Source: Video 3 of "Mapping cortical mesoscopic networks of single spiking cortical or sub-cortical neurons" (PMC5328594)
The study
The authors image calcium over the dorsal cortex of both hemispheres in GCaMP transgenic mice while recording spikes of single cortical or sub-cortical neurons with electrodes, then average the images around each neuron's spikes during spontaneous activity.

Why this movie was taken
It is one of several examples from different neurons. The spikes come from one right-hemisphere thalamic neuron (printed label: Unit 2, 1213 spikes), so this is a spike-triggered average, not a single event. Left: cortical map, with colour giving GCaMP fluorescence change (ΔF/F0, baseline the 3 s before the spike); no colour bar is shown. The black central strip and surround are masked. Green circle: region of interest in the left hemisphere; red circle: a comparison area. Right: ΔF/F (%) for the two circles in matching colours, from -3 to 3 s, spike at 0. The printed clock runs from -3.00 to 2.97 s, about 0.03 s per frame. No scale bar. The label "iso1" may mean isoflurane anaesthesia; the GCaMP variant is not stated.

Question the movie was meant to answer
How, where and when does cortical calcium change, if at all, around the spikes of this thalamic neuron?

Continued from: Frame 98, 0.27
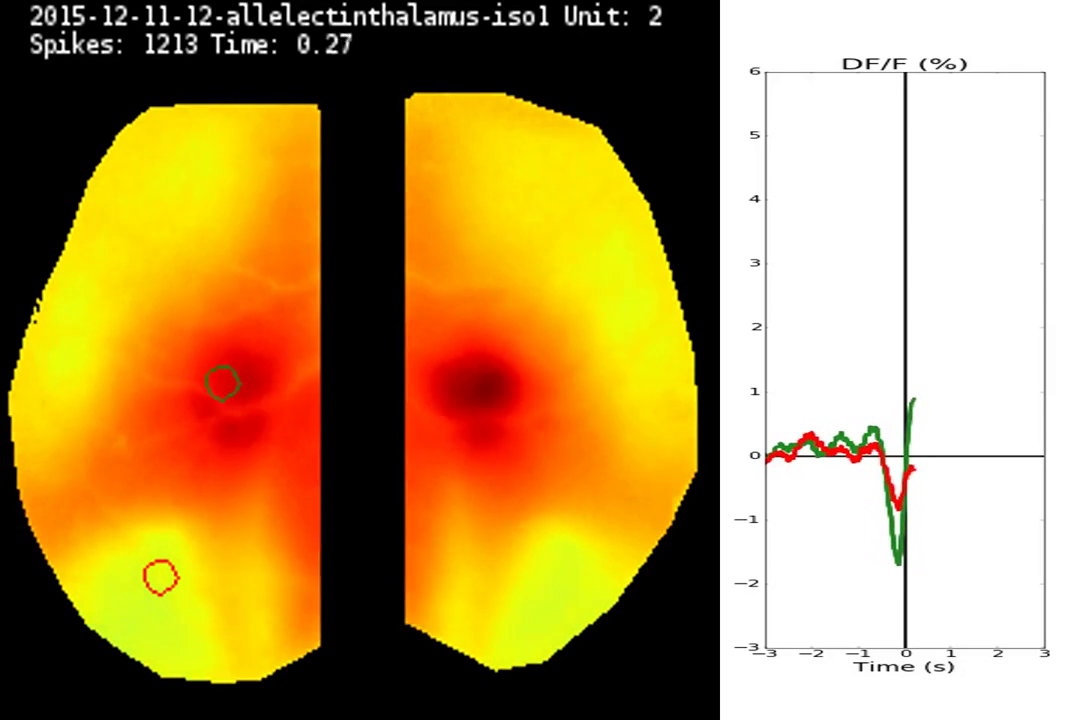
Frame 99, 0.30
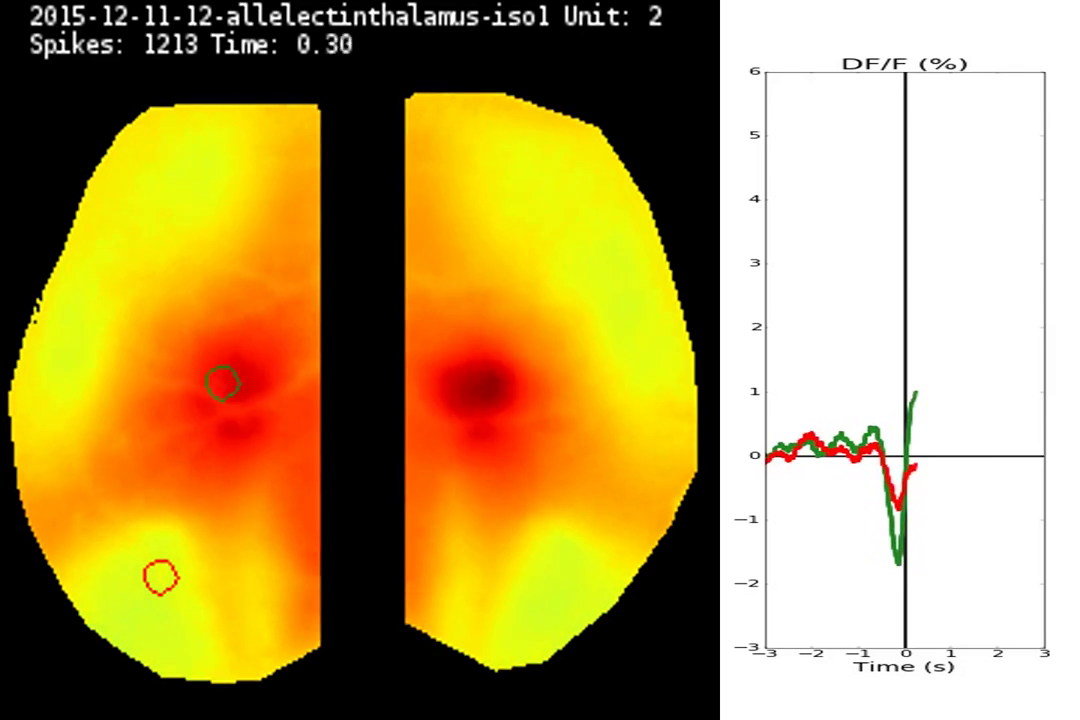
Cortical activity appears to crest and begin to recede on both sides about 0.3 s after the thalamic spike. The right central focus, probably limb or trunk somatosensory cortex, stays strongest but weakens a little, by about 0.05%, and the left focus and the smaller partners behind both lose a little too. Lateral cortex and anterior retrosplenial cortex fall back more, by nearly 0.1%, while visual cortex barely changes and stays among the lowest. The region of interest reads about 1.0% and the comparison area about -0.15%, both still rising, but the plotted traces trail the map and may not yet include this turn.

Population firing has probably already slowed, so calcium is now cleared faster than it enters; adaptation, inhibition or fading thalamic drive could each do this. The near-simultaneous decline suggests that the hemispheres leave the active state together, with the central foci holding on slightly longer than retrosplenial and lateral territory, perhaps through stronger recurrent excitation. One short step cannot exclude a brief wobble, since a field-wide flicker is nearly this large.

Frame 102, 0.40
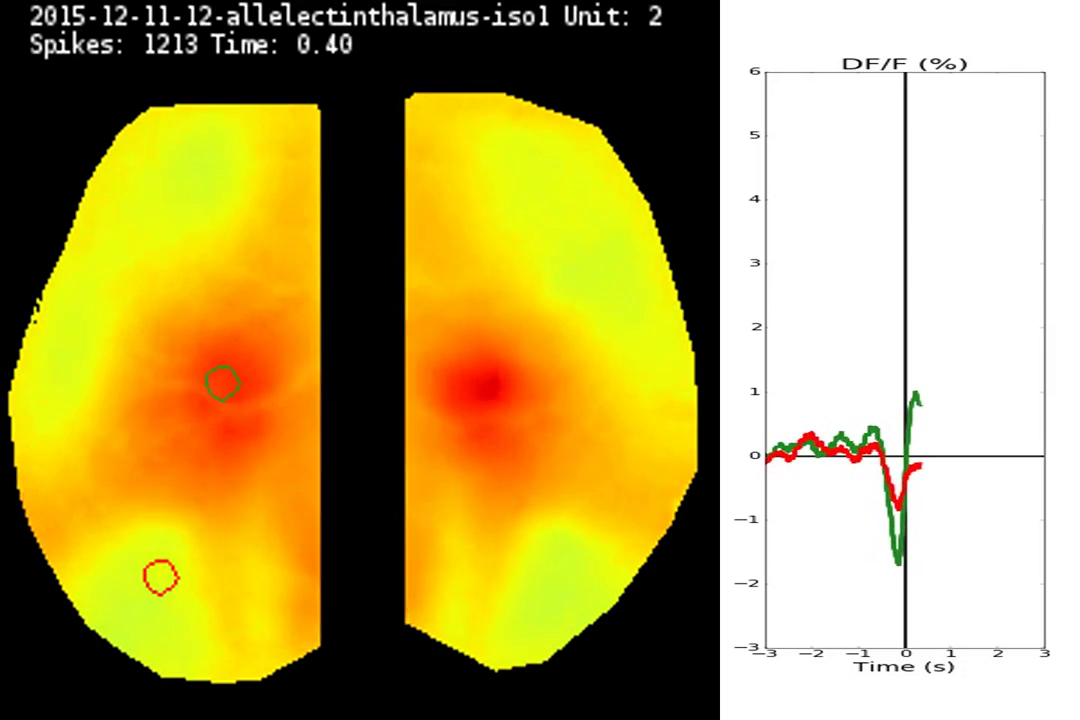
The central cortex is now clearly leaving its active state on both sides, so the turn I saw at 0.30 s was a real peak and not a wobble. Central calcium drops by about 0.25% in each hemisphere over this 0.1 s. The right central focus shrinks to a small core that is still the strongest point, while the left focus blurs into its surroundings and the partners behind both fade. Retrosplenial cortex loses at least as much as the foci, about 0.25 to 0.3%, although it was less active. The region of interest has crested near 1.0% and fallen to about 0.8%, still above baseline, whereas visual cortex barely changes and the comparison area holds near -0.15%.

Because visual and far lateral cortex loses little while central and medial territory drops, this looks like firing winding down in the recruited network, not a uniform dimming. Probably adaptation and inhibition curb recurrent excitation while pumps clear calcium, with GCaMP decay stretching the fall. The right core survives because it falls in parallel with the left from a higher level, so it gives no separate sign of longer same-side thalamic drive.

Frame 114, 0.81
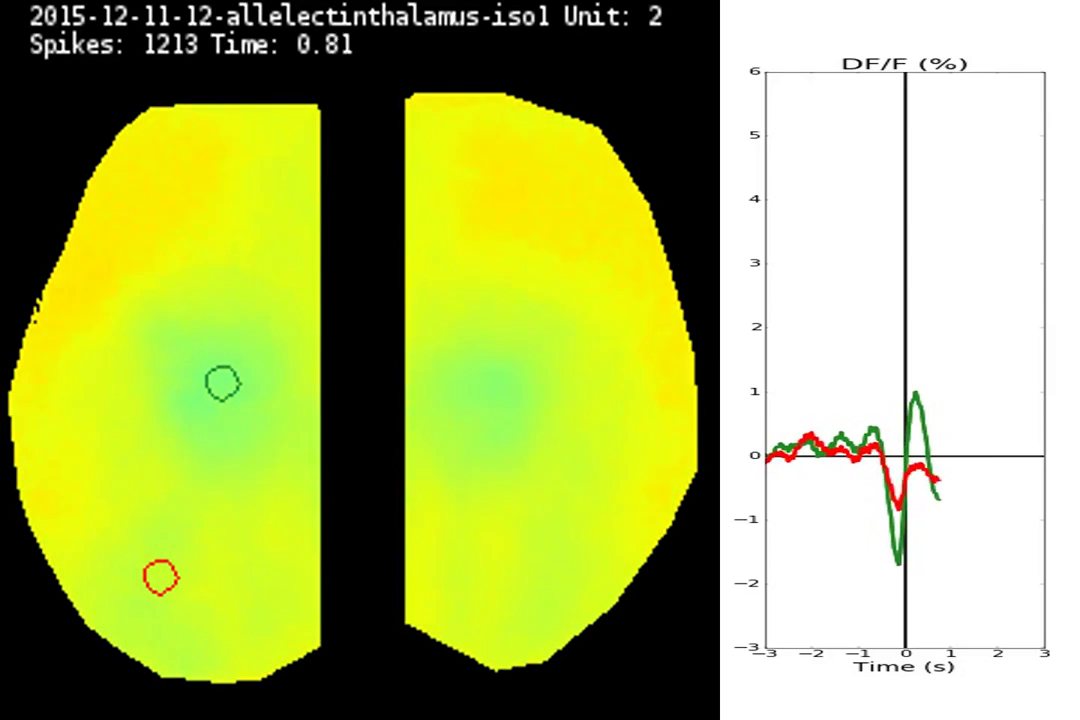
The cortex swings from its active state into a second, shallower trough on both sides, deepest in the central and left retrosplenial territory that had just been active. The central foci, probably limb or trunk somatosensory cortex, fade steeply, with the right core lasting to about 0.54 s. Retrosplenial cortex falls ahead of central cortex and is lowest by about 0.65 s, more so on the left; central cortex follows and is lowest near 0.76 s. By 0.81 s retrosplenial cortex has regained more than half of its loss and the central trough is starting to shrink, while frontolateral cortex has risen slightly. The region of interest falls to about -0.7%, against -1.7% before the spike, and the comparison area to about -0.4%.

GCaMP decay alone would stop at the resting level, so probably firing is suppressed by adaptation, inhibition or lost thalamic drive. Blood volume rising after local activity could also darken these same areas. The troughs lie roughly 0.85 s apart, and earlier peaks spaced by 0.7 to 0.9 s fit the idea of a slow rhythm shared with this thalamic neuron.

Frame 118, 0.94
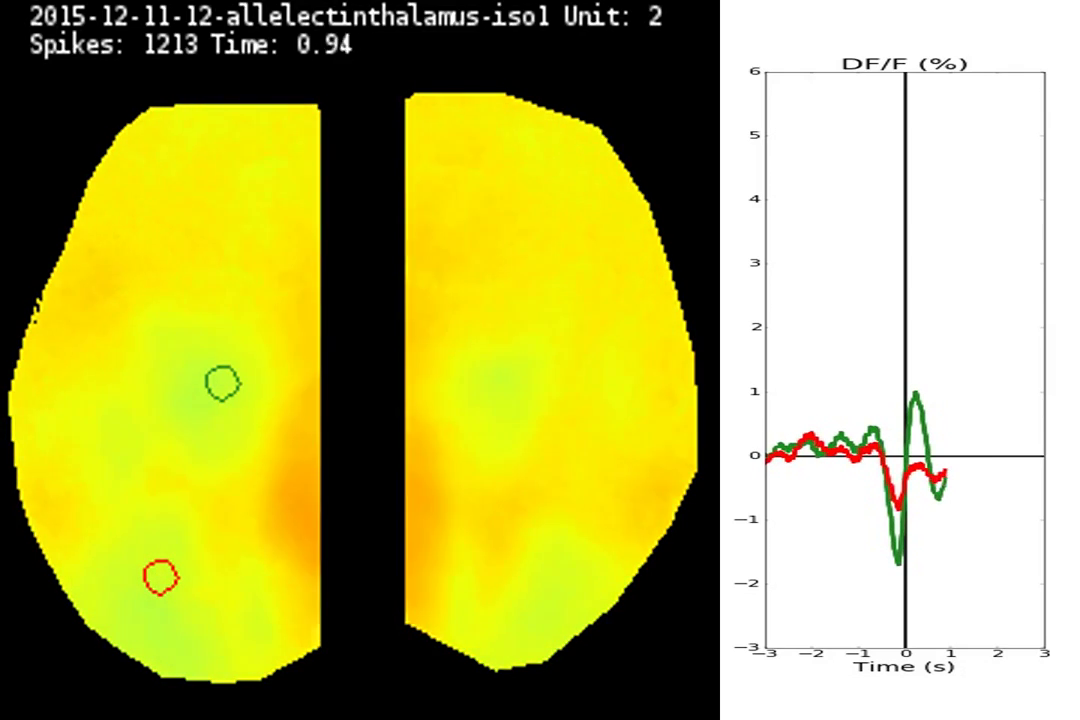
The cortex leaves its second trough on both sides, and retrosplenial cortex leads. Calcium there climbs throughout the interval, gaining about 0.4 to 0.5% in 0.13 s, so that retrosplenial cortex becomes the highest territory, more broadly on the left, and the rise extends forward along the midline. Central cortex climbs too, by about 0.3%, but from lower, so its troughs shrink inward to small low cores. Frontal and posterolateral cortex changes little, and visual cortex stays low. The region of interest recovers from about -0.7% to -0.4%, the comparison area from -0.4% to about -0.25%.

Probably neurons are re-entering an active state together; this pace is fast for blood volume, so renewed firing is the likelier cause. The central cores may lag because adaptation or inhibition outlasts their stronger activity, or because local blood volume is still raised. Around the spike retrosplenial cortex was the last to return to baseline and now it is the first, so this rebound is not a simple repeat, even if a slow rhythm sets its timing. Its left-leaning, midline origin gives no sign of same-side thalamic drive.

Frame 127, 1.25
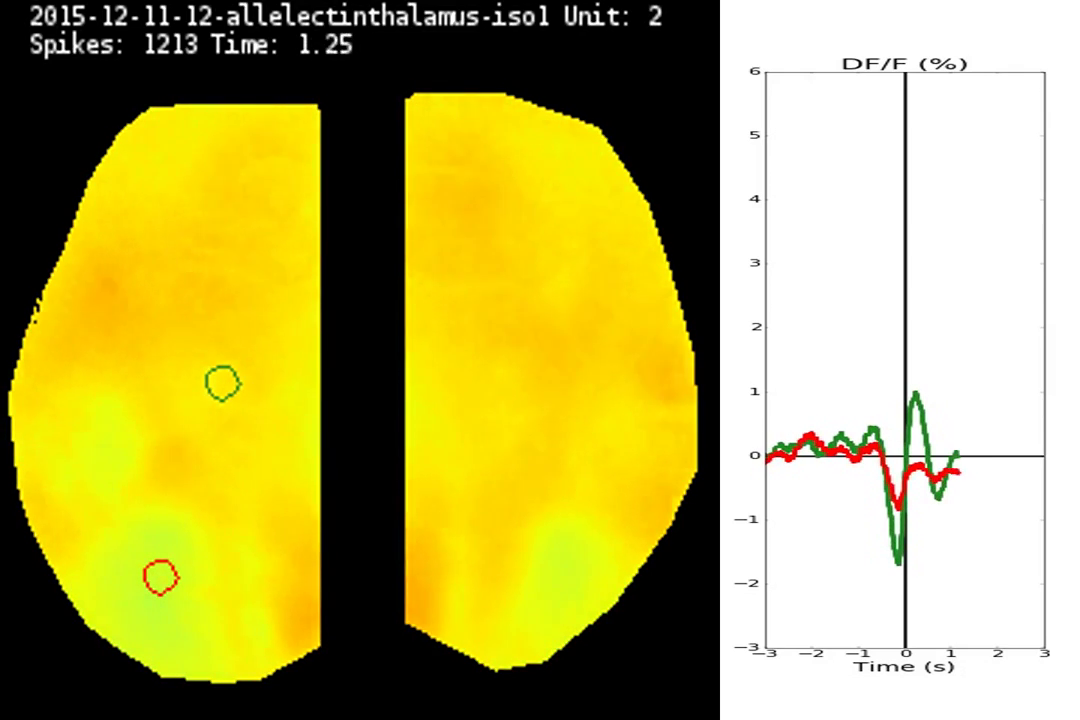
Central cortex, probably limb or trunk somatosensory, completes its rebound on both sides, while retrosplenial activity crests and fades. The low central cores fill steadily, reaching baseline at about 1.15 s, roughly 0.1 s after retrosplenial cortex peaks beside the midline near 1.03 s. Anterior retrosplenial cortex then declines, leaving only a small posterior remnant by 1.25 s. Left lateral cortex stays slightly low, and visual cortex remains lowest on both sides. The region of interest returns from about -0.4% to zero, while the comparison area holds near -0.25%.

Central neurons probably resume firing together, a little behind retrosplenial neurons. The gradual filling does not separate renewed firing from fading blood volume as the reason the cores lagged. The rebound lacks the earlier right-sided focus and reaches only baseline, against 1.0% after the spike. A slow rhythm with variable cycle length would blur like this in a spike-triggered average, so the single events may not be weaker. A single down-up transition with a damped aftermath fits equally well.

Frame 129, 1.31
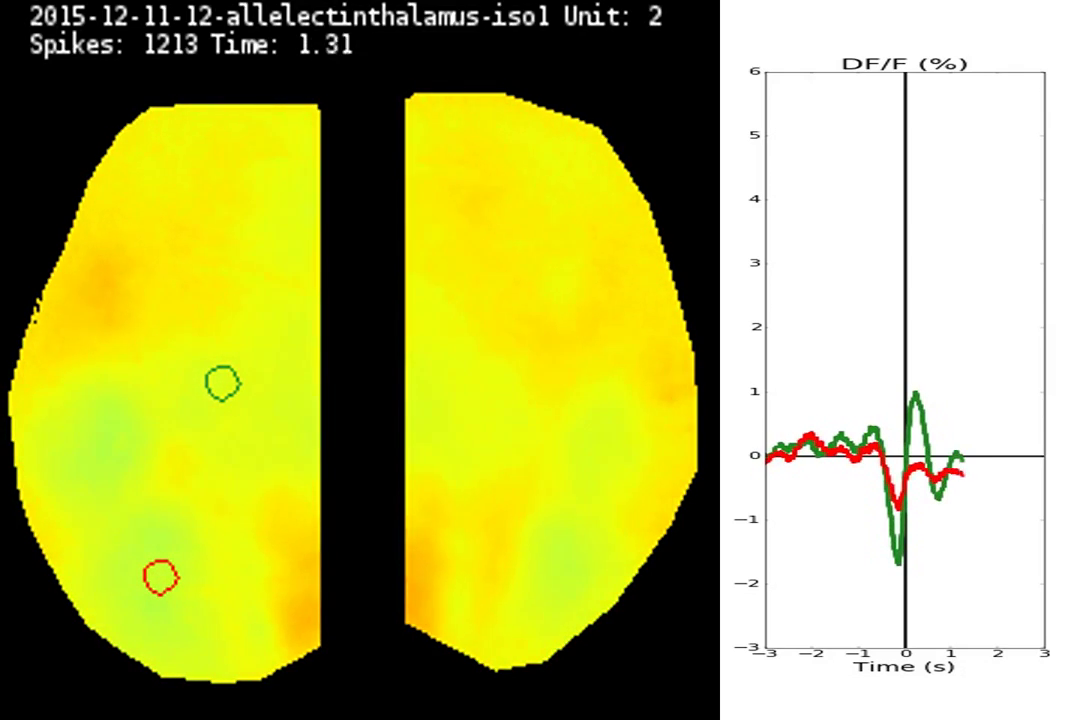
The cortex slips out of its weak rebound on both sides. Anterior retrosplenial cortex was already below its crest, and now central, medial frontal and left lateral cortex fall together by about 0.12 to 0.17%, with no clear starting point. The left lateral patch, probably lateral somatosensory cortex, dips again to rival visual cortex as the lowest area, and a fainter partner appears on the right. Posterior retrosplenial cortex holds its level, so the remnant I described at 1.25 s is not fading with the rest. The region of interest crests near zero and slips to about -0.1%, with the comparison area near -0.3%.

Many neurons are probably reducing their firing together, through shared drive or callosal coupling. This crest follows the post-spike peak by roughly 0.85 s, close to the trough spacing, which modestly favours a damped slow rhythm. At about a tenth of a percent, though, the fall is no larger than pre-spike fluctuations, and field-wide flicker supplies part of it. The sparing of posterior retrosplenial cortex suggests regional inputs rather than a uniform down state.

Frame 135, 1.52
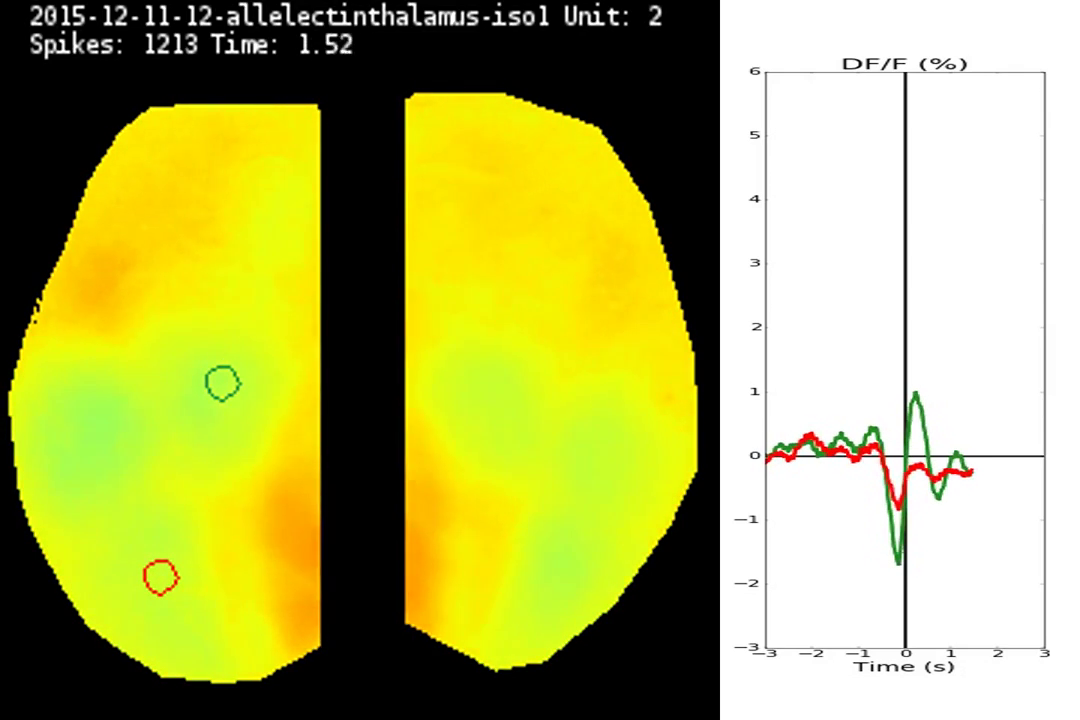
Central and retrosplenial cortex now move in opposite directions on both sides. Central territory, probably limb or trunk somatosensory, sinks into a third, faint trough: the left focus emerges by about 1.38 s and the right, weaker, follows by 1.42 s. Meanwhile retrosplenial calcium rises beside the midline until about 1.45 s and then holds, stronger on the left and extending forward. The midline drop I noted at 1.31 s was therefore brief. The left lateral patch deepens and its right partner persists, while frontal cortex fluctuates without clear change. The region of interest slips to about -0.25%, meeting the nearly flat comparison area.

Retrosplenial neurons are probably becoming active while central firing wanes, so this is neither a whole-cortex down state nor a uniform blood-volume change. Retrosplenial cortex also recovered ahead of central cortex after the second trough, and this dip comes roughly 0.8 s later. That favours a damped slow rhythm with regional phase differences, though the small amplitude leaves residual spontaneous activity possible.

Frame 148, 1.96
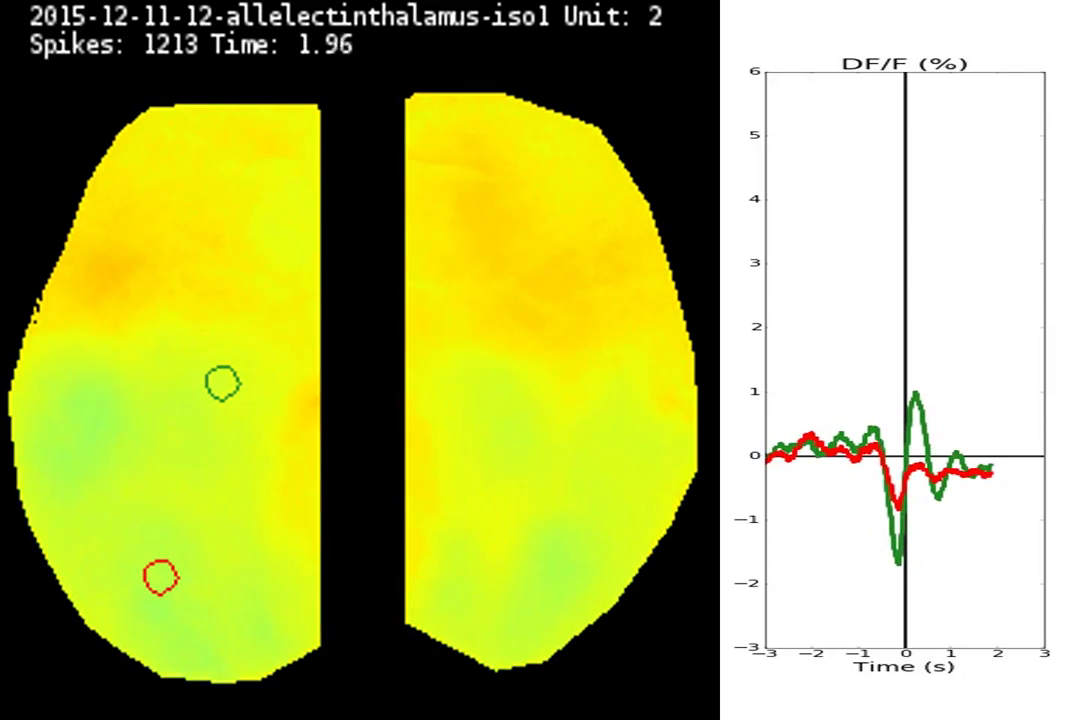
Retrosplenial cortex ends its brief active phase on both sides, while the faint central trough fades without a clear rebound. Retrosplenial calcium crests near 1.58 s, more strongly on the left, then drops quickly by 1.72 s to small remnants beside the midline. Central cortex, probably limb or trunk somatosensory, recovers slowly until it nearly blends with its surroundings, dimming slightly again after 1.89 s. The left lateral and right visual patches stay low and frontal cortex stays higher. The region of interest creeps from about -0.25% to -0.15%, with the comparison area flat near -0.3%.

Retrosplenial firing has probably waned. A cycle of about 0.85 s would put a central peak near now, and the region of interest barely rises, so the rhythm is either strongly damped or too variable in timing to survive averaging. The lasting posterior deficit is probably slower: blood volume, prolonged low firing or signal drift could each hold it below baseline.

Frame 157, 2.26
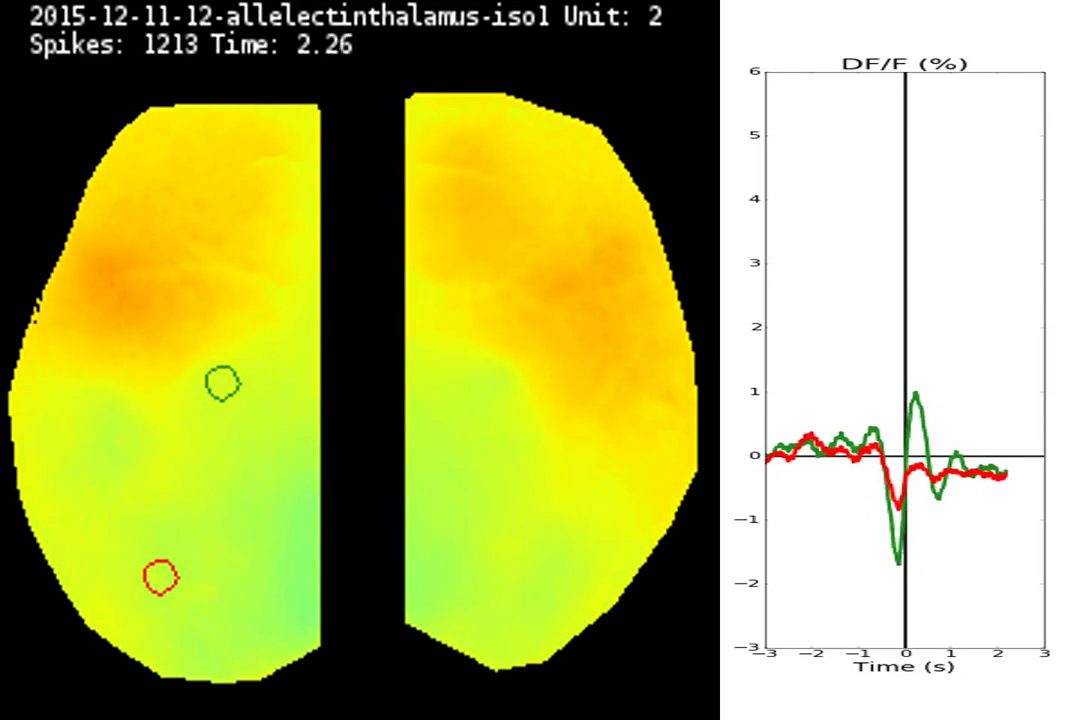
Retrosplenial cortex completes its loss of activity and swings from remnant high to lowest territory on both sides, while frontolateral cortex, probably motor and orofacial somatosensory, gains calcium. The midline remnants persist at 1.99 s and vanish by 2.06 s, and a trough replaces them by 2.16 s, deeper on the left. The frontolateral rise fluctuates but strengthens overall by 2.26 s, strongest in a left lateral focus with a broader right counterpart. The left lateral patch fills by about half and the right visual patch only slightly, so the posterior deficit I called lasting is partly shifting between regions. The region of interest stays near -0.25% and the comparison area near -0.3%.

Probably retrosplenial neurons fall quiet while frontolateral neurons fire more, which could mean that midline and lateral networks oppose each other here. The bilateral match suggests callosal or shared subcortical coupling, but with central cortex still showing no clear rebound and changes this small and late, residual spontaneous activity fits better than a response tied to the thalamic spike.

